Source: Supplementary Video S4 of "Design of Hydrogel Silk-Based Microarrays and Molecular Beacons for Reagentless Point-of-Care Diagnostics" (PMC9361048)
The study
The authors print droplets of silk hydrogel containing molecular beacons on glass slides and test them at room temperature as sensors for influenza virus sequences. A beacon is a DNA hairpin with a fluorophore (6-FAM) and a quencher; it is designed to be dark when closed and to fluoresce when opened by binding a complementary DNA target.

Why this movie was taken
It tests beacons for two influenza genes on one slide. No cells are filmed. The labelled rows are MB(N2), neuraminidase, on top and MB(H1), hemagglutinin, below, with three replicate spots each. cDNA targets for H1, N1 and N2 are applied during the recording; the array has no beacon for N1. Text boxes above the array name targets. Grey level is fluorescence intensity (scale 0 to 100%), imaged by camera with shallow angle illumination and a x10 objective. Spots are roughly 1 mm wide; scale bar 1 mm. The printed clock runs from 0:00 to about 9 min 24 s.

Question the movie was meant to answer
How does the fluorescence of each row of spots behave when the different targets are applied?

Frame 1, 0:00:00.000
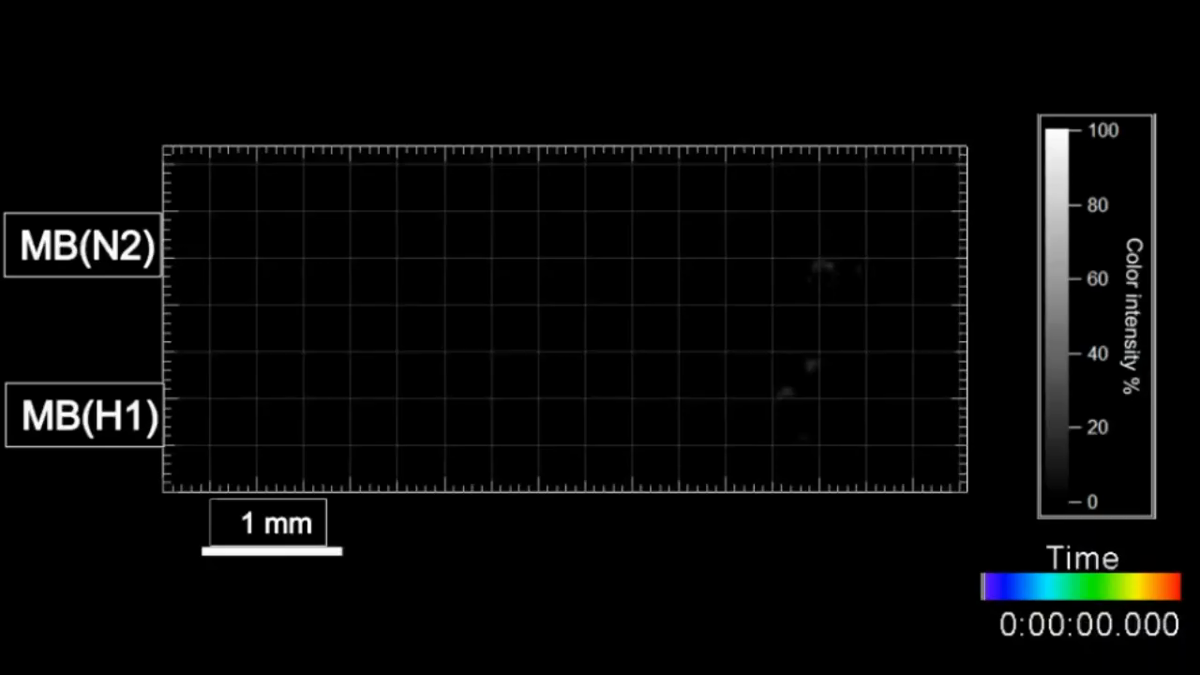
Each spot is a silk hydrogel holding many copies of one DNA hairpin, three replicates of the neuraminidase N2 beacon above three of the hemagglutinin H1 beacon. In a typical molecular beacon, the paired stem holds the fluorophore, here 6-FAM, against its quencher, so excitation energy is lost without emission. A complementary strand pairs with the loop, and because that longer duplex is stiffer and more stable than the stem, it forces the stem apart and fluorescence rises. The water-filled gel should keep the beacons in place while letting short DNA diffuse in, so the response speed probably reflects both diffusion and hybridization.

The experiment asks whether each row answers only its own cDNA. N1 is a useful specificity test, since it comes from the same gene family as N2 but has no beacon here.

At time zero no target is named above the array, and the beacons appear mostly closed: neither row shows a spot outline. Nearly all of the field is flat black without camera grain, whereas unlit silk arrays in the study's companion movies are grainy and faintly fluorescent. The display floor therefore probably hides residual glow, and a small open fraction would not be seen. A few weak patches toward the far end of both rows could be incompletely quenched beacons or light scattered by the silk. Darkness alone cannot show that the beacons are present and functional; only opening on their matching target can.

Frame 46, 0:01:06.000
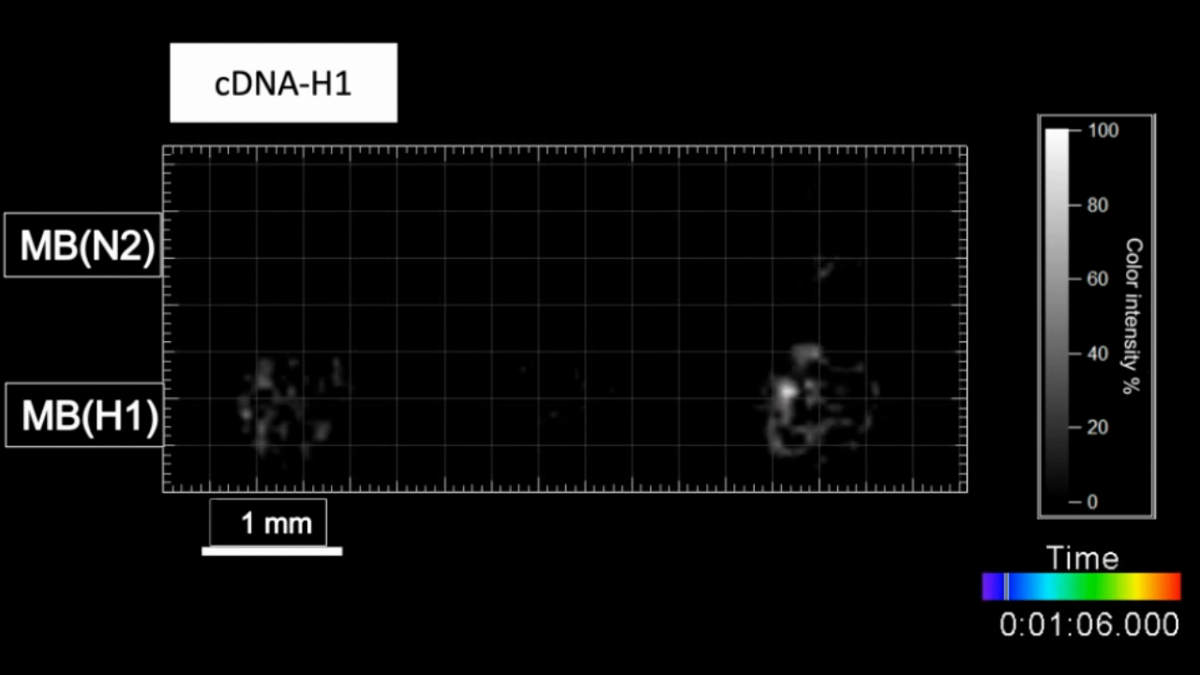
The H1 beacons have begun to open on their matching strand. Both rows stayed below visible signal through 1:00, with only the weak patches flickering, even after cDNA-H1 was first named at that clock time. By 1:06 two of the three H1 replicates show the patchy outline of their spots, while the N2 row stays at its background. A large effect of liquid or stray light should have brightened both rows, so this favours sequence-specific opening.

The response appeared within about 6 s of the label, although the label may not mark the exact moment of application. In that time short DNA would diffuse only tens of micrometres in water, yet signal is scattered across the millimetre-wide spots, so target probably enters through the exposed gel surface rather than from the rim. Most lit areas are still dim, suggesting that only some beacons have opened. The patchiness may reflect uneven gel thickness, porosity or beacon loading. The middle H1 replicate shows only specks, perhaps because target reached it later or it holds fewer working beacons.

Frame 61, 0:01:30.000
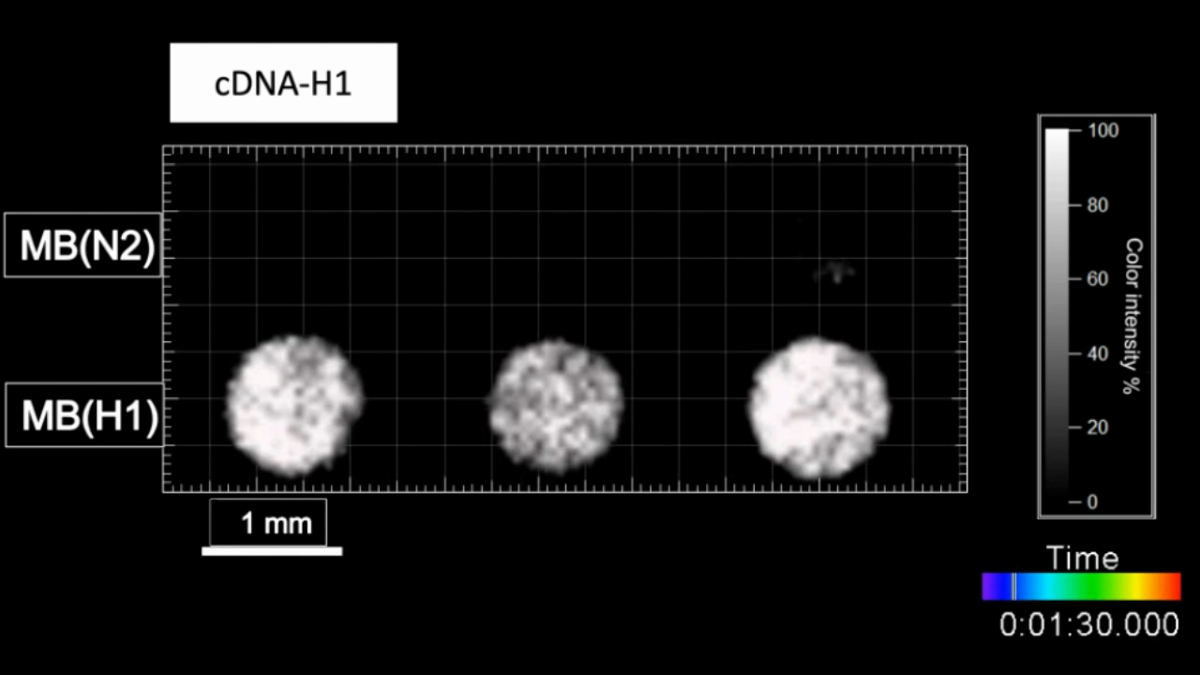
The H1 beacons are now opening throughout all three replicates, as more copies bind cDNA-H1 and their fluorophores move away from the quenchers. Each gel fills in across its whole width by 1:12 to 1:18 and then brightens everywhere, with no front moving in from the rim, which supports target entry through the exposed surface. The steady rise over 24 s probably combines continuing delivery of target into the gel with hybridization.

The middle replicate does hold working beacons: it lights up by 1:12 and keeps rising, but reaches only mid-scale by 1:30 while much of the outer two nears 100%. Later target arrival or lower beacon loading both still fit; a lasting difference at plateau would favour loading. The outer spots are close to the display ceiling, so further opening there may be hidden.

The N2 row shows only its flickering weak patch, so H1 target is not detectably opening N2 beacons, although their function remains untested.

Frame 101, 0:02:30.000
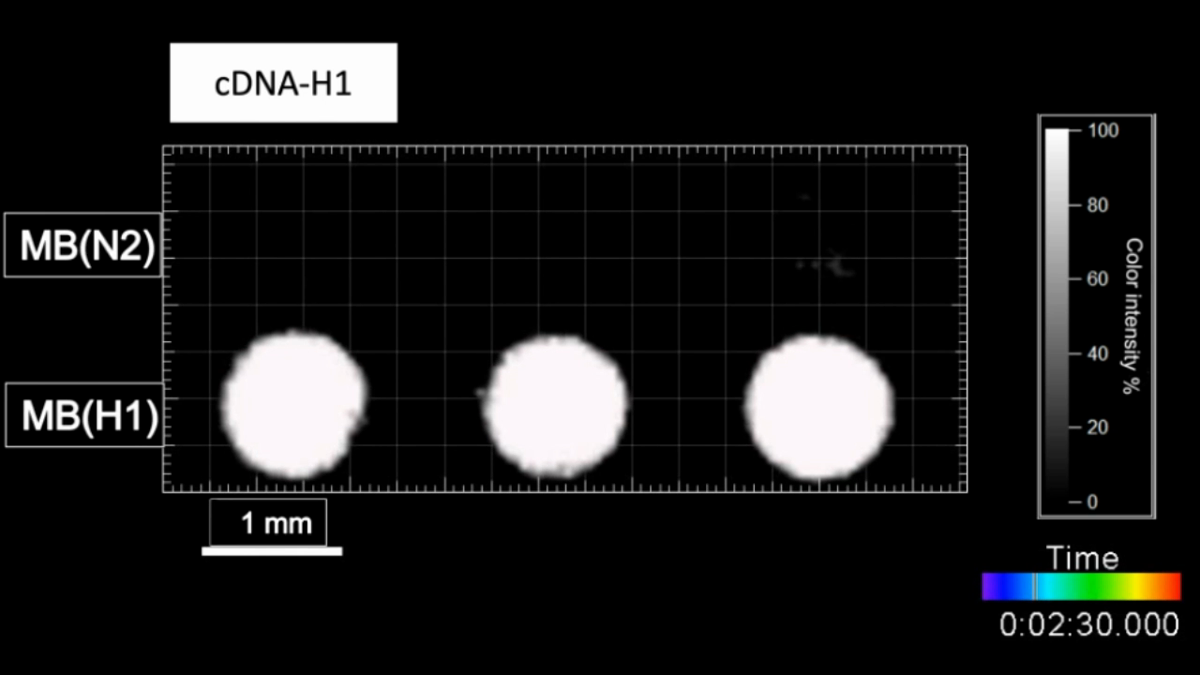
The H1 beacons keep opening until all three gels reach the display ceiling, as more hairpins pair with cDNA-H1 and hold their fluorophores away from the quenchers. The third replicate is almost uniformly at 100% by 1:54 and the first by about 2:00 to 2:06; the middle one trails them by roughly 10 to 20 s, keeping a few dim specks at 2:12 and losing nearly all by 2:30. The earlier dim patches therefore did contain working beacons, which probably opened later or were fewer.

The plateau comparison I proposed cannot now separate late target arrival from lower loading, because the clipped signal hides both the true plateau and any remaining differences between spots.

The lit area of each H1 gel is still widening slightly, as its thinner or dimmer margin passes the display floor. No halo appears around the spots, but that floor would hide a faint one. Better support for retention comes from the study's separate leakage recording, where the surroundings of the gels did not brighten progressively over 25 min. The N2 row still shows only flickering specks, which extends the selectivity to about 90 s of H1 response; N2 function remains untested.

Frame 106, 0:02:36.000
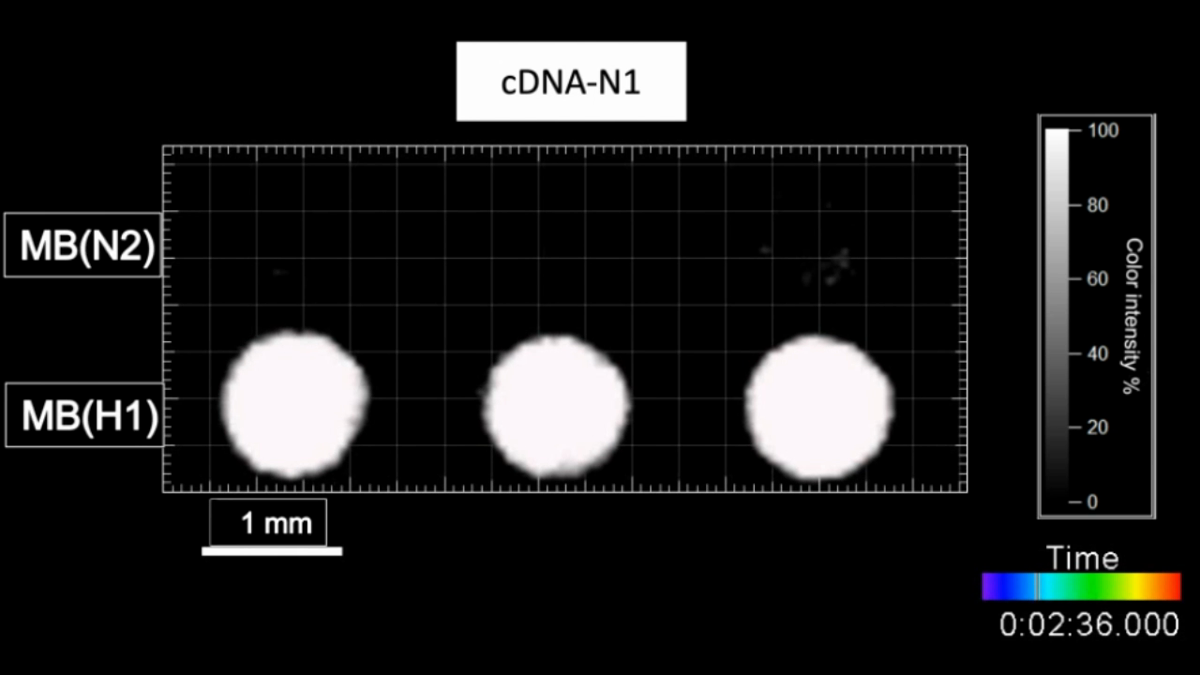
The system has not visibly changed, but the test has: cDNA-N1 is now named in place of cDNA-H1, so the N2 beacons face a sequence from their own gene family. N1 and N2 are different neuraminidase subtypes, and their genes have diverged considerably. If the beacon loop lies in a divergent stretch, N1 should pair too poorly to pay the cost of opening the stem. The N2 row still shows only faint specks, including one in the first replicate that is no stronger than the earlier flicker. It is too early to call this rejection, since the label has only just changed and even the H1 beacons took about 6 s to show a response after theirs.

The H1 beacons remain open at the display ceiling, so their duplexes have not detectably come apart. Whether cDNA-H1 was washed out or N1 simply added is not shown, and clipping would hide any extra H1 opening caused by N1.

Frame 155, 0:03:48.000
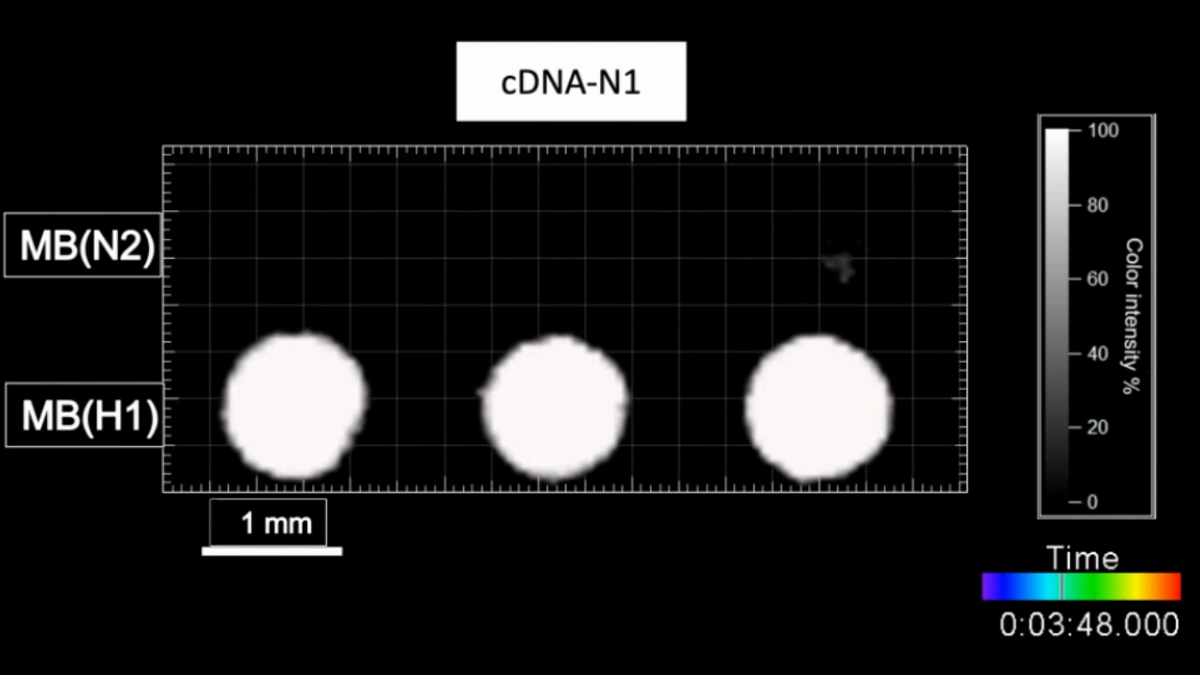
The N2 beacons show no population-wide opening through 72 s with cDNA-N1 named, and this is now long enough to mean something, since the H1 beacons began responding within about 6 s of their target being named and filled all three gels soon after. No N2 replicate develops a spot outline; the speck in the first one is gone by 2:42. The weak patch in the third brightens a little at 3:06 to 3:12 and then eases, without filling the gel. The lit margins of all three H1 gels widen slightly and draw back over the same period, so a small shared change in light or background explains the patch better than N1 pairing. N1 probably pairs too poorly with the N2 loop to force the stem apart, although opening of a few beacons below the display floor would also look dark.

Two alternatives remain. The N2 beacons may not work, which their own target can test. N1 may also not have reached the gels, which this array cannot check without an N1 beacon; no step in the H1 gels marked its naming.

The H1 gels hold at the display ceiling, so their beacons remain largely open, though clipping could hide a modest loss.

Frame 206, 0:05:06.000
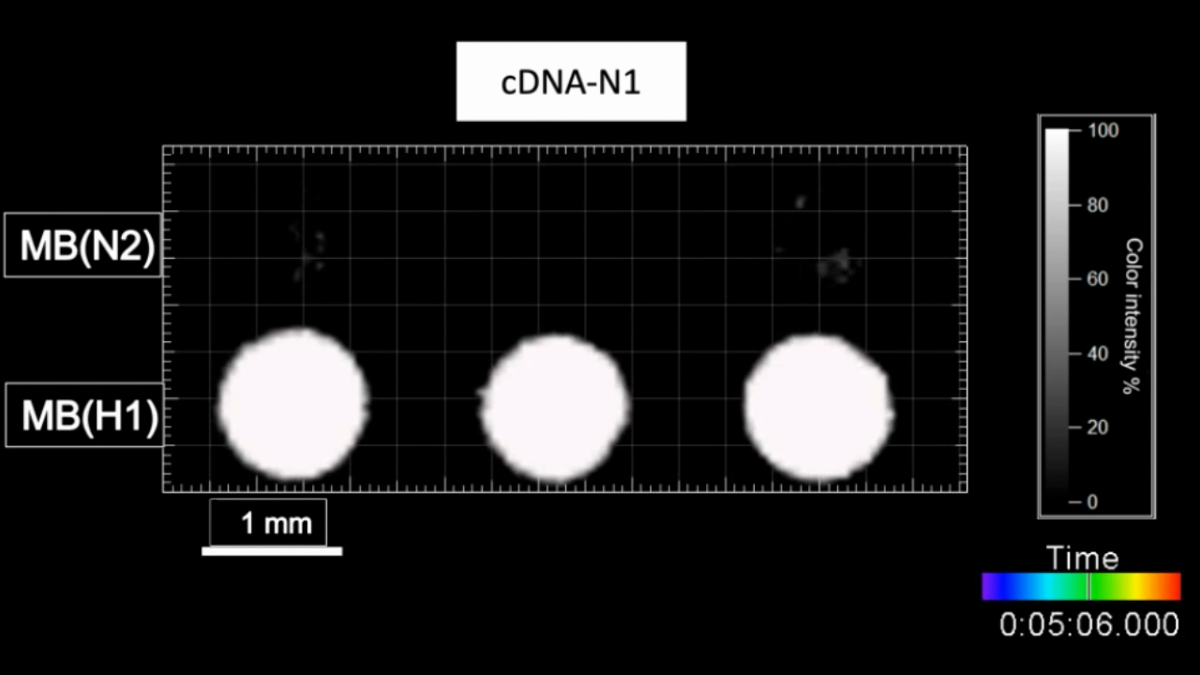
The N2 beacons still do not open as a population, even though cDNA-N1 has now been named for about 150 s, longer than the H1 beacons needed to go from dark to the display ceiling with their own target. Faint specks do appear in the first N2 replicate from 4:18 to 4:30 and come and go until 5:06, while the weak patch in the third spreads slightly. They stay well below mid-scale and never fill a gel, and the middle replicate remains essentially dark.

A few N2 beacons may be opening through weak pairing with N1 or spontaneous stem fraying, but another explanation fits better. The lit margins of all three H1 gels widen from 4:12 and then rise and fall almost in step with the N2 specks, both peaking at 5:00 and easing at 5:06. Different beacons, one type already open, would hardly fluctuate together through hybridization, so illumination or background across the slide probably lifts basal signal just over the display floor. Steady brightening in all three N2 gels would favour cross-hybridization, and that is not seen. The H1 beacons remain largely open. N2 function and N1 delivery are still unproven.

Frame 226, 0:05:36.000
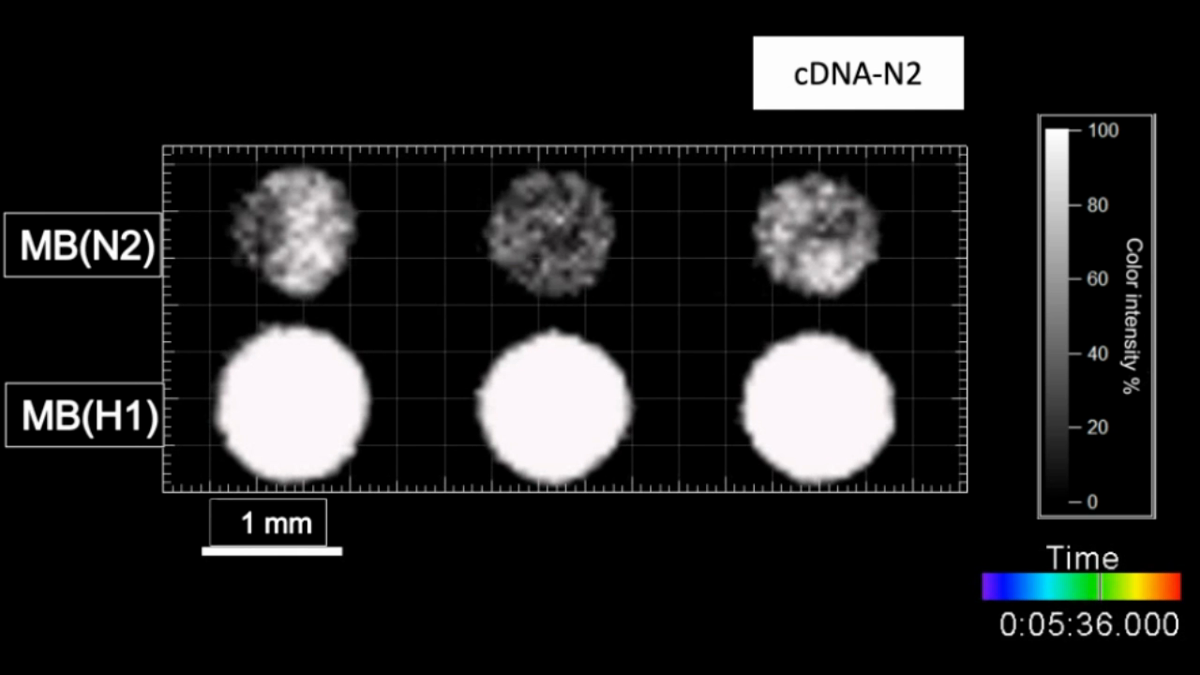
The N2 beacons are now opening on their own target, so they do work: their darkness with cDNA-H1 and cDNA-N1 was not a failure of the sensor. With cDNA-N2 named, the row is still essentially dark at 5:12. By 5:18 signal is scattered across all three gels, and it climbs steadily to 5:36, a lag much like that of H1. This strengthens the case that N1 pairs too poorly to open the stem, although N1 delivery is still unconfirmed.

The middle N2 replicate trails the outer two, as the middle H1 replicate did. That shared pattern favours a positional cause, such as target delivery or illumination, over a loading fault in one spot. The first and third gels brighten most where their weak specks had been, so those specks were probably basal fluorescence from beacon-rich or better-lit gel rather than N1 binding.

The H1 gels also change at 5:18: their lit area widens by about 3 to 6% in one step, then holds while N2 signal multiplies, so light spilling from the N2 gels is not the cause. Added liquid altering light or background is likely; extra H1 opening on N2 target cannot be excluded because the gels are saturated. The N1 label brought no such step.

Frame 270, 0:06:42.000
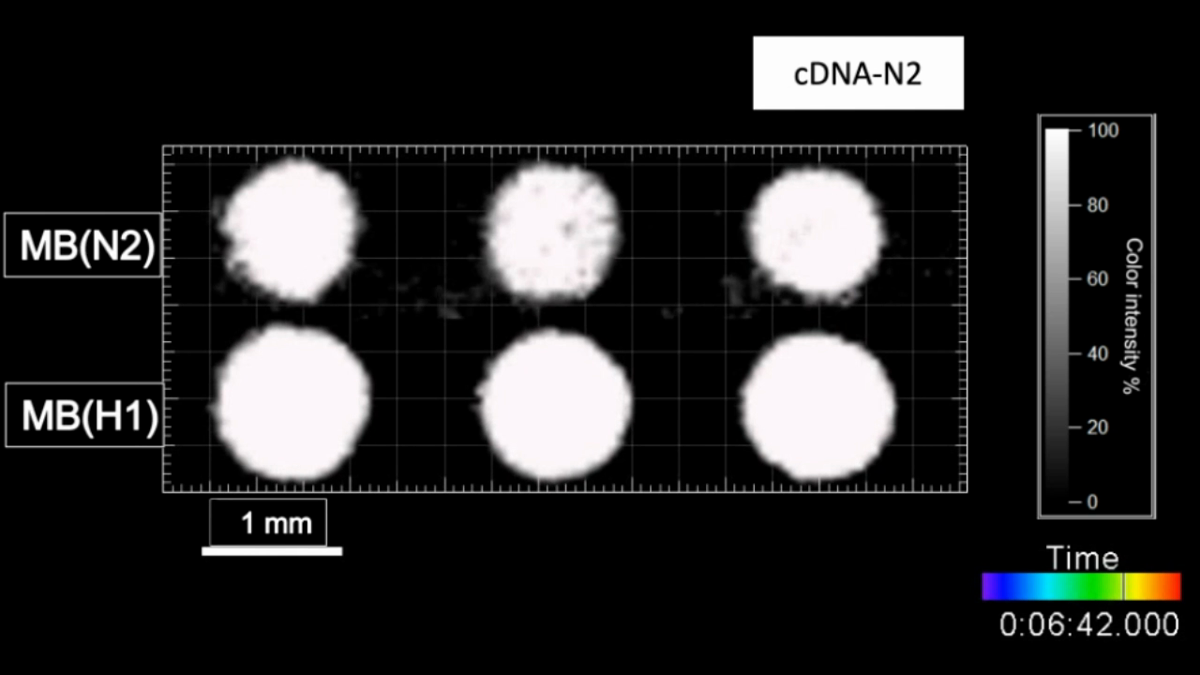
The N2 beacons keep opening as more hairpins pair with cDNA-N2, and their gels now approach the display ceiling. The first gel saturates across almost all its width by 6:30 and the third nearly so by 6:42, while the middle one still has dim specks. In the first gel the half facing the middle spot leads, but the other half rises with it rather than waiting for a front, which suggests uneven gel thickness, beacon loading or light.

From their first visible signal, the outer N2 gels needed about 72 to 78 s to fill, against roughly 48 to 66 s for H1. Lower loading, less target or slower pairing could each explain this, as could different display settings for the two rows.

Faint signal also appears between the rows, persisting from 6:06 and spreading near the middle and third N2 gels. It stops along one straight line above the H1 row, the same across the array, which diffusing DNA would not do. The rows were therefore probably displayed as separate strips, with background crossing the floor only in the N2 strip. That background could be scattered light, free fluorescence in the liquid or a few leaked N2 beacons, and its absence near H1 says little. The H1 beacons remain at the ceiling.

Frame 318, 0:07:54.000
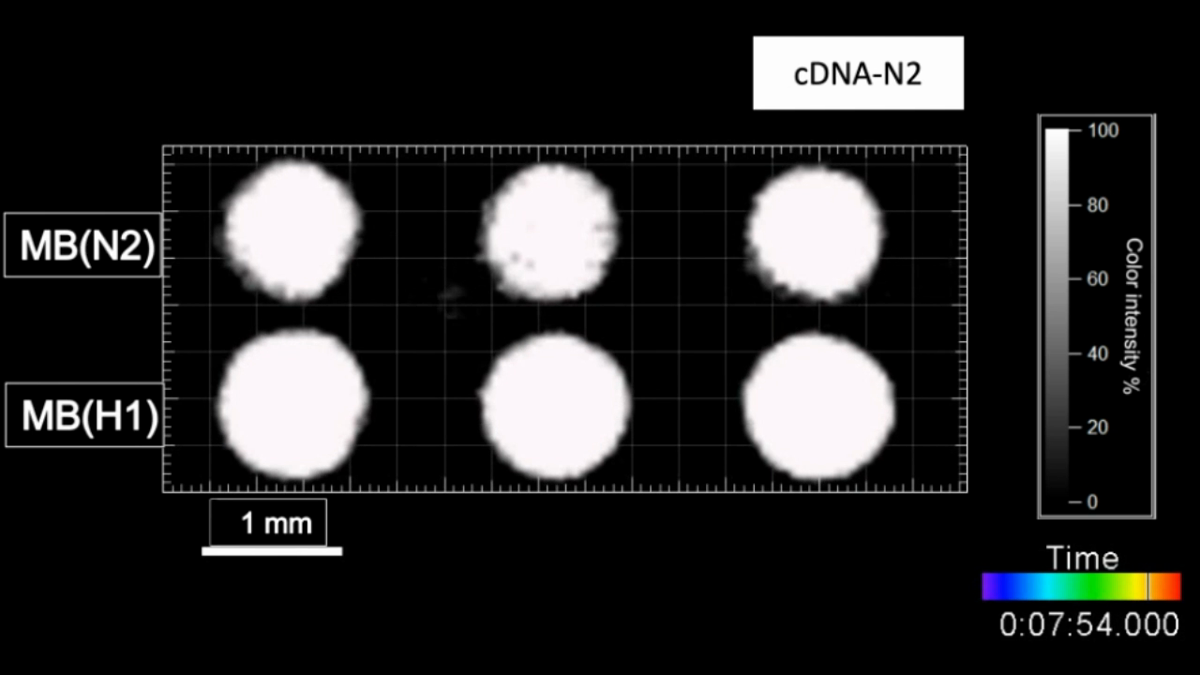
The N2 beacons finish most of their opening, with enough hairpins paired to cDNA-N2 to keep all three gels at or near the display ceiling. The middle gel, the last to fill, is almost uniform from 7:00 to 7:18. Both beacon types are therefore open together, and the H1 gels stay saturated, so there is no visible sign that N2 target displaces bound H1 strands.

Between 7:18 and 7:30 the faint signal between the rows, which had strengthened until about 7:00, largely fades. In the same few seconds the lit margins of all six gels, H1 as well as N2, draw back, and a few dim specks return in the middle N2 gel. Separate beacon types are unlikely to lose their targets at once, so widespread duplex dissociation is a poor explanation. A drop in illumination or background across the slide explains all three changes, showing most in the gel nearest the ceiling. A change in the liquid over the array could act the same way and might carry away free fluorescence. Slight photobleaching is possible but should not be this abrupt. By 7:54 the middle N2 gel is just below its fullest.

